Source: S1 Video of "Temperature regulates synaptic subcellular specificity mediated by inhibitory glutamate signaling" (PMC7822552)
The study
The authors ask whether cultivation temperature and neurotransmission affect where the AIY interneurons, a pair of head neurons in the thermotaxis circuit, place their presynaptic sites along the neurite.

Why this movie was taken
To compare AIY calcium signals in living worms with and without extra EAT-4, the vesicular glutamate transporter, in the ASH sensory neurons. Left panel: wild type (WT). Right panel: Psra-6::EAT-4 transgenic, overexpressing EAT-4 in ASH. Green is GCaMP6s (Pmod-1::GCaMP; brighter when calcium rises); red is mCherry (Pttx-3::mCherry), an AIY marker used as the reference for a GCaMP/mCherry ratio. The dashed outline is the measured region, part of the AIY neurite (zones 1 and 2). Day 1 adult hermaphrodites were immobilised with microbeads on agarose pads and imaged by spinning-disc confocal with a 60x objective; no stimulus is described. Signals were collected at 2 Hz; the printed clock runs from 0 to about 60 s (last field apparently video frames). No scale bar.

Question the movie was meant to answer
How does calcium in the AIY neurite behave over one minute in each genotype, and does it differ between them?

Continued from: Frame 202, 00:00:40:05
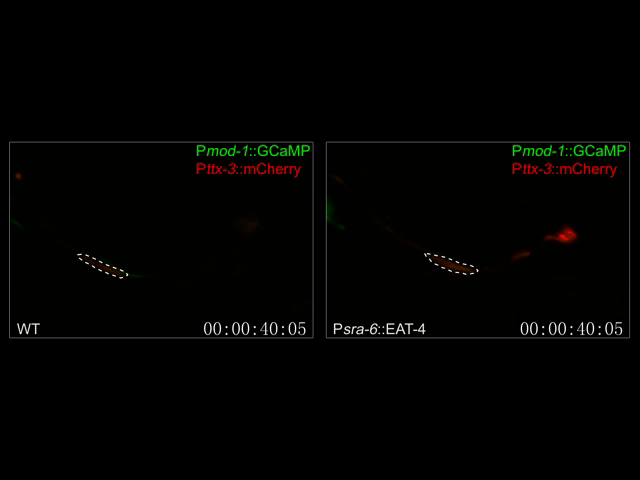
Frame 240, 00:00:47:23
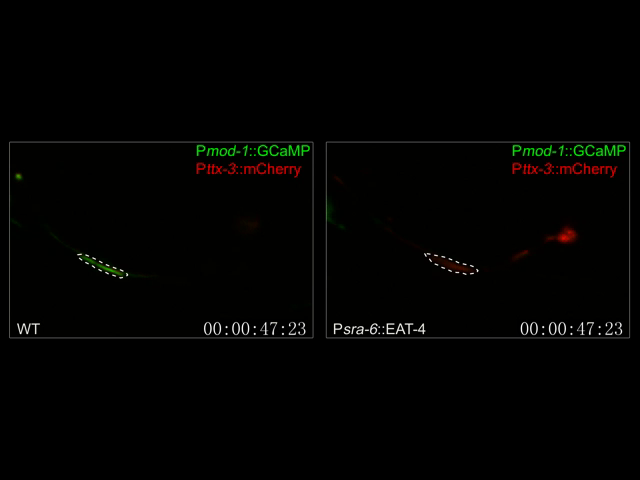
The wild-type AIY neurite fires two more calcium episodes, its fifth and sixth. The fifth begins at about 41.6 seconds, when GCaMP rises within one sample along the outline, the thin process beyond and the distal spot; the end nearest the soma and the spot gain a little more in the next sample, as the far half starts to dim. It fades over the next three to four seconds, then rises sharply again at about 47.6 seconds. Brief entry followed by slower clearance therefore recurs. Raw GCaMP peaks are now lower, but the fifth still reaches a GCaMP/mCherry ratio like earlier ones, so reporter dimming explains much of the loss.

Onset gaps of about 12 and then six seconds bracket the earlier seven and nine, so irregular input or a stochastic trigger fits better than a regular pacemaker. The sixth rise also starts while the distal spot still holds a GCaMP-mCherry mix and the outline keeps about twice the GCaMP it had before the fifth. My suggestion that AIY must first return to its plateau is therefore weaker; any refractory brake must lift sooner.

The EAT-4 neurite shows no second rise. Its last excess GCaMP fades until about 44 to 46 seconds, consistent with slow clearance. Six episodes against one fits rarer activation, but in only one worm each.

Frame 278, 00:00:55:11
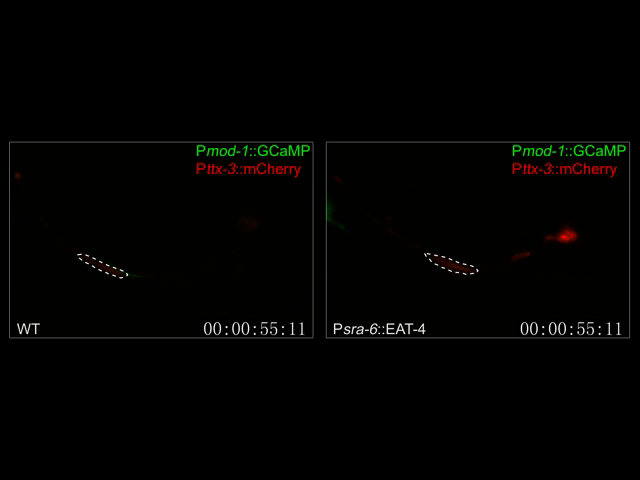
Calcium in the wild-type AIY neurite drains from its sixth episode back to a low level. The end nearest the soma peaks one sample after the far half, as in the fifth. GCaMP in the outline stays near its peak for about 0.8 s, halves in little more than a second, and falls below mCherry by about 51 seconds, with little change after 53 to 54. The course resembles earlier episodes, although the sixth began before the fifth had fully cleared. Closely spaced entries therefore do not overwhelm the pumps and buffers or leave a visible calcium build-up, although by now bleaching could hide a small one.

The half of the outline farther from the soma again loses GCaMP sooner, while the distal spot turns to a mix and then mostly mCherry, finishing slightly later. The GCaMP-only structure nearer the nerve ring, which had stayed bright through the quiet gaps between AIY episodes, fades at about 50 to 52 seconds. It leaves no visible mCherry and has not followed AIY's rises, so it is probably another Pmod-1-expressing neuron with its own timing.

The EAT-4 neurite shows no second rise, now about 24 seconds after its only episode, so rarer AIY activation remains the better reading of this pair.

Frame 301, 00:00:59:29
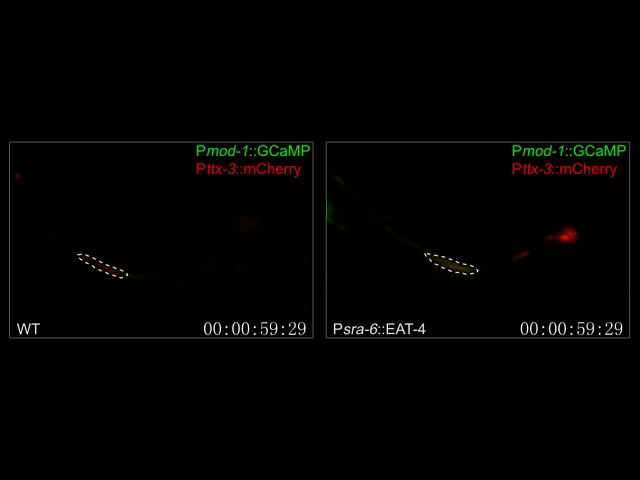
The AIY neurite in the EAT-4 worm enters a second calcium episode, about 25 seconds after its first, so that activation was not a one-off. Within a second, GCaMP overtakes mCherry along the outline and lights the thin process beyond, while the soma stays mCherry-dominated. The half farther from the soma is brightest first, and over the next 0.8 s it dims as the soma-side end gains GCaMP. The first episode followed the same order, and this time the mCherry process near the soma hardly changes. That favours calcium entering mainly in the far half, probably near zone 2, then spreading toward the soma, over the focus drift I suggested earlier.

GCaMP then fades more slowly and still mixes with mCherry at the end, about four seconds after onset, again suggesting slower clearance than in wild type, although reporter levels differ.

The wild-type neurite stays low. The final count, six episodes against two, fits rarer AIY activation with extra EAT-4, but one worm each cannot establish this or show direct inhibition by glutamate.

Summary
AIY interneurons collect input from sensory neurons and release transmitter from sites along one neurite, where calcium reports activity. In the wild-type worm, the neurite begins with high calcium, which falls from about 6 s and settles by 9-10 s. It then re-enters the high state at about 13.2, 20.6, 29.6, 41.6 and 47.6 s, with no described stimulus. Each rise takes one to two 2 Hz samples and includes the outline, thin process and distal spot, while the soma does not visibly respond. Channels along a depolarised neurite probably open together. After each of these brief peaks GCaMP halves in about 1.2-1.6 s and nears its low level in roughly four seconds or a little more, probably as pumps and buffers clear calcium, with some GCaMP6s lag.

In the EAT-4 worm, the neurite stays low until about 31 s, then rises, halving in over two seconds and needing about eight to lose most of the rise. A second episode begins at about 56 s and is still subsiding at the end. Extra EAT-4 in ASH therefore leaves AIY excitable. Both reporters dim through the minute, and GCaMP dims more than mCherry in the somata, so raw peaks shrink; the repeated abrupt rises, with mCherry persisting, still exclude bleaching as the main cause of the declines.

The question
The movie answers partly. AIY calcium in both worms alternates between a low level and abrupt episodes with slower decays. The wild-type neurite shows six episodes, the first already under way at 0 s, against two in the EAT-4 worm. The wild-type rise at 20:17, from the low level at 12:29, shows the switching; 31:05 shows the EAT-4 worm's first response after a long silence, and 59:29 its second still fading while wild type is low. These two recordings differ clearly, consistent with rarer AIY activation under extra EAT-4. One worm per genotype cannot establish a genotype effect, unequal reporter levels prevent comparing amplitudes by eye, and nothing here shows that glutamate acts directly on AIY.

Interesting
1. Wild-type AIY activates at irregular intervals of about 6-12 s without a described stimulus. One candidate is motor-command state: in other immobilised worms at constant temperature, AIY calcium was anticorrelated with the reversal neuron AVA and correlated with forward-run neurons [PMC8139836]. Synaptic noise, excitation light or intrinsic excitability could also trigger it. The irregularity is fairly certain; the cause is unknown. Imaging AIY together with AVA, and recording *unc-13* and *lite-1* mutants at varied light intensity, would separate these.

2. In both EAT-4 episodes, the half farther from the soma brightens first, and the soma-side end gains GCaMP as it dims. The fifth and sixth wild-type episodes show a weaker version, with the soma-side end peaking one sample later. Calcium may enter mainly near zone 2 and spread inward. I am moderately confident in the order, less in the mechanism, since 2 Hz is slow and focus may drift. Faster ratiometric imaging with tagged EGL-19 or UNC-2 channels would test it.

3. Calcium seems to clear more slowly in the EAT-4 worm, perhaps through weaker extrusion, lingering entry or a larger load. Confidence is low to moderate: the difference appears in fractional decay, but only one decay is complete. Fitting ratio decays in many worms with matched single-copy reporters, with and without GLC-3, would test this.

